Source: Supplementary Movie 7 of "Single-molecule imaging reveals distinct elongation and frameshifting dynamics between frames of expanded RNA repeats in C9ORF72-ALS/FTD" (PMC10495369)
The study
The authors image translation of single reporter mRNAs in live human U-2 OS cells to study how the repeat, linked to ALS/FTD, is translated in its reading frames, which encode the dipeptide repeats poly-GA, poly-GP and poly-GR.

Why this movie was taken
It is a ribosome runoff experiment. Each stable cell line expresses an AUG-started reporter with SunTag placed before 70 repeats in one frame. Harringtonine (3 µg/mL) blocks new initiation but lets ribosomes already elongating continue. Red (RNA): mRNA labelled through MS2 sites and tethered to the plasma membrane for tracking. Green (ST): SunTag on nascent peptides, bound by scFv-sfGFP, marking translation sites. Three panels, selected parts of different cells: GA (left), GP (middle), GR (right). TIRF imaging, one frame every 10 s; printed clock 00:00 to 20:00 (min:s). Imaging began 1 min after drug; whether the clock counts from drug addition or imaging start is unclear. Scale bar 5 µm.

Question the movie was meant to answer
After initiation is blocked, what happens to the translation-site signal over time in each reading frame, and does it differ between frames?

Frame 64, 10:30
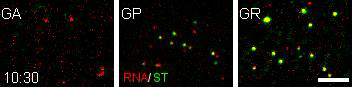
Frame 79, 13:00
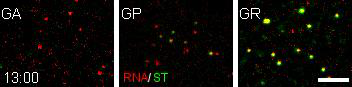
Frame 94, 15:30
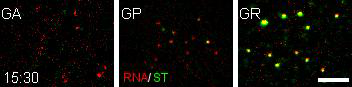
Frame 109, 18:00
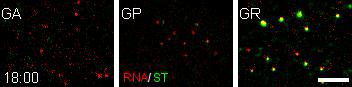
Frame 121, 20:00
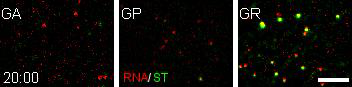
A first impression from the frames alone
A SunTag particle visits a spot, vanishes, returns within about 0.2 µm two minutes later, then gains RNA and stays: possible live capture of an untethered, still-loaded polysome. Frames: an RNA-poor SunTag particle is present at 12:00 and absent at 12:30, 13:00 and 13:40. One reappears at nearly the same place, allowing for cell drift, at 14:00-14:10. It shows RNA by 14:20-14:50 and holds both signals to 20:00. The notes record only the second arrival. Inference: if the MS2 label is also the membrane tether, an untethered polysome could look SunTag-only and gain RNA label when captured. Some RNA-poor particles would then be cytoplasmic polysomes rather than released peptide. This one would still be loaded about 13 min after the block, so slow GR clearance would not depend on long membrane tethering. Re-docking of one particle and two unrelated visits both fit.

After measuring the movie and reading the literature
Late-arriving translation site probably already carries RNA
A glowing particle does vanish and one settles about 0.2 µm away two minutes later, but RNA signal is probably already there when it arrives, so the clip does not show a free ribosome-loaded mRNA being captured by the membrane; a one-frame loss of RNA signal just after arrival stays unexplained.

What could not be settled comes first. Raw two-channel intensities, exposure order, axial position and an untethered runoff are not available. One test of my own explanation also failed: in resident GR sites RNA signal does not drop when a site moves by up to 2.5 pixels (1036 measurements). The cause of the RNA dip described below is therefore unknown.

Harringtonine blocks initiation, so a SunTag-bright mRNA late in the movie still carries unfinished ribosomes. The first reader saw a SunTag particle near two bright GR sites visit, vanish, return two minutes later and gain RNA. Since the MS2 coat protein is also the membrane tether, they proposed capture of an untethered polysome.

The two visits are real. SunTag is strong at frame 73, absent from 75 to 84, back at 85 and stable to 121, with positions 0.22 µm apart after drift correction. The earlier particle seems to cross the area rather than sit there. Its RNA is above the green-only range at frame 71 only; frames 73 and 74 are truly RNA-poor.

On the second arrival RNA is probably present at once: in frame 85 SunTag is 0.45 and RNA 0.43 of docked levels, although 2% of empty positions have as much red. RNA then falls to 0.29 for one frame while SunTag is 0.89, and recovers. Residents show such a drop in about 2 of 1036 measurements, so the dip is unusual.

Looking for repeats, an automated rule found seven fresh persistent arrivals in Movies 7 and 9. Two had red beforehand. RNA is present in the first frame of 5 of the other 5, and none is SunTag-first. Two of the five, the target and one in the ZNF598-knockdown panel, have a one-frame RNA dip just after arrival. In the second the red lies 1.4 pixels from the green; in the target it does not.

The best reading is a labelled, still-loaded mRNA entering the TIRF patch and settling (about 60%, inferred). A later paper on this system notes uneven brightness from mRNA fluctuation in the evanescent field, which could matter here but is untested. Capture of an untethered polysome has about 10% support. Whether both visits are one particle is undecided.

Loaded GR sites at 20 min are already plotted in Fig. 4f, and in Fig. 6d for ZNF598 knockdown. Late arrivals are excluded from such curves, and a reviewer had already raised tethering. The event says nothing firm about tethering and GR clearance.

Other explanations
1. Untethered loaded polysome captured (about 12%). For: the 86 dip; frames 73-74; label equals tether; a similar dip at ZNF frame 23. Against: red is present one frame before the dip in both cases; no fresh arrival has a first frame without RNA (0 of 5); steady label gain would not go up, down, up. The first-visit steps (about 0.5 µm² per 10 s, D about 0.012 µm²/s if it is one particle) are slow for a free mRNP (inferred from general expectation).

2. SunTag peptide or green-only particle meeting an RNA (about 13%). For: green-only particles exist in this cell (R/G 0.03-0.38); 73, 74 and 86 fall in that range; a passing RNA could explain frame 85. Against: no red resident at the site during 75-84; full SunTag then stays with RNA for 6 min.

3. Compression or display artefact as sole cause of the dip (about 15%). For: green saturates, colour is compressed. Against: about 2 of 1036 resident measurements dip below half.

Same particle returning: plausible, undecided. Extrapolating first-visit motion, a return this close has roughly 1% chance, still above an unrelated hit; the spot was chosen after the fact.

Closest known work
Nearest opened: PMC12436648 (passages): SunTag/MS2-CAAX-tethered runoff in U-2 OS cells; says mRNA fluctuation in the evanescent field makes brightness heterogeneous. Same system; poly(A)60 reporter; no SunTag-first docking in the passages read.
PMC10495369 (opened): the source; slow GR runoff, label equals tether; does not describe this event.
PMC13090027 (passages): SunTag/harringtonine runoff in HeLa cells with sequential channels; no capture event in passages read.
PMC4764586 (abstract only): mobility of ribosome-loaded mRNAs.
Yan 2016, Goldman 2021 and Livingston 2023, cited for tethering, were not opened.
Left as new: only a one-frame RNA dip after 2 of 5 arrivals, cause unknown.

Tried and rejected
Drift, splice, focus jump: neighbours move under 1 px and stay bright; frame differences are smooth.
Lateral motion as cause of red dips: not supported in resident sites.
GR arrival at frame 31 as a replicate: RNA-poor spots at frames 17-26 lie nearby, but the link breaks at 25, 27 and 29-30, red equals green at 28 (R/G 1.09), and RNA is 0.87 of docked at 31. It fails the strict fresh-arrival rule, so it is not counted.
ZNF frame 31, earlier cited as a clean arrival, had weak red beforehand (99, 33, 68) and is no longer counted. My earlier claim that the first visit carried RNA is narrowed to frame 71.
Many track starts in checks are relinks or splits and were dropped.
Red measure works: it finds green-only particles down to R/G 0.03.

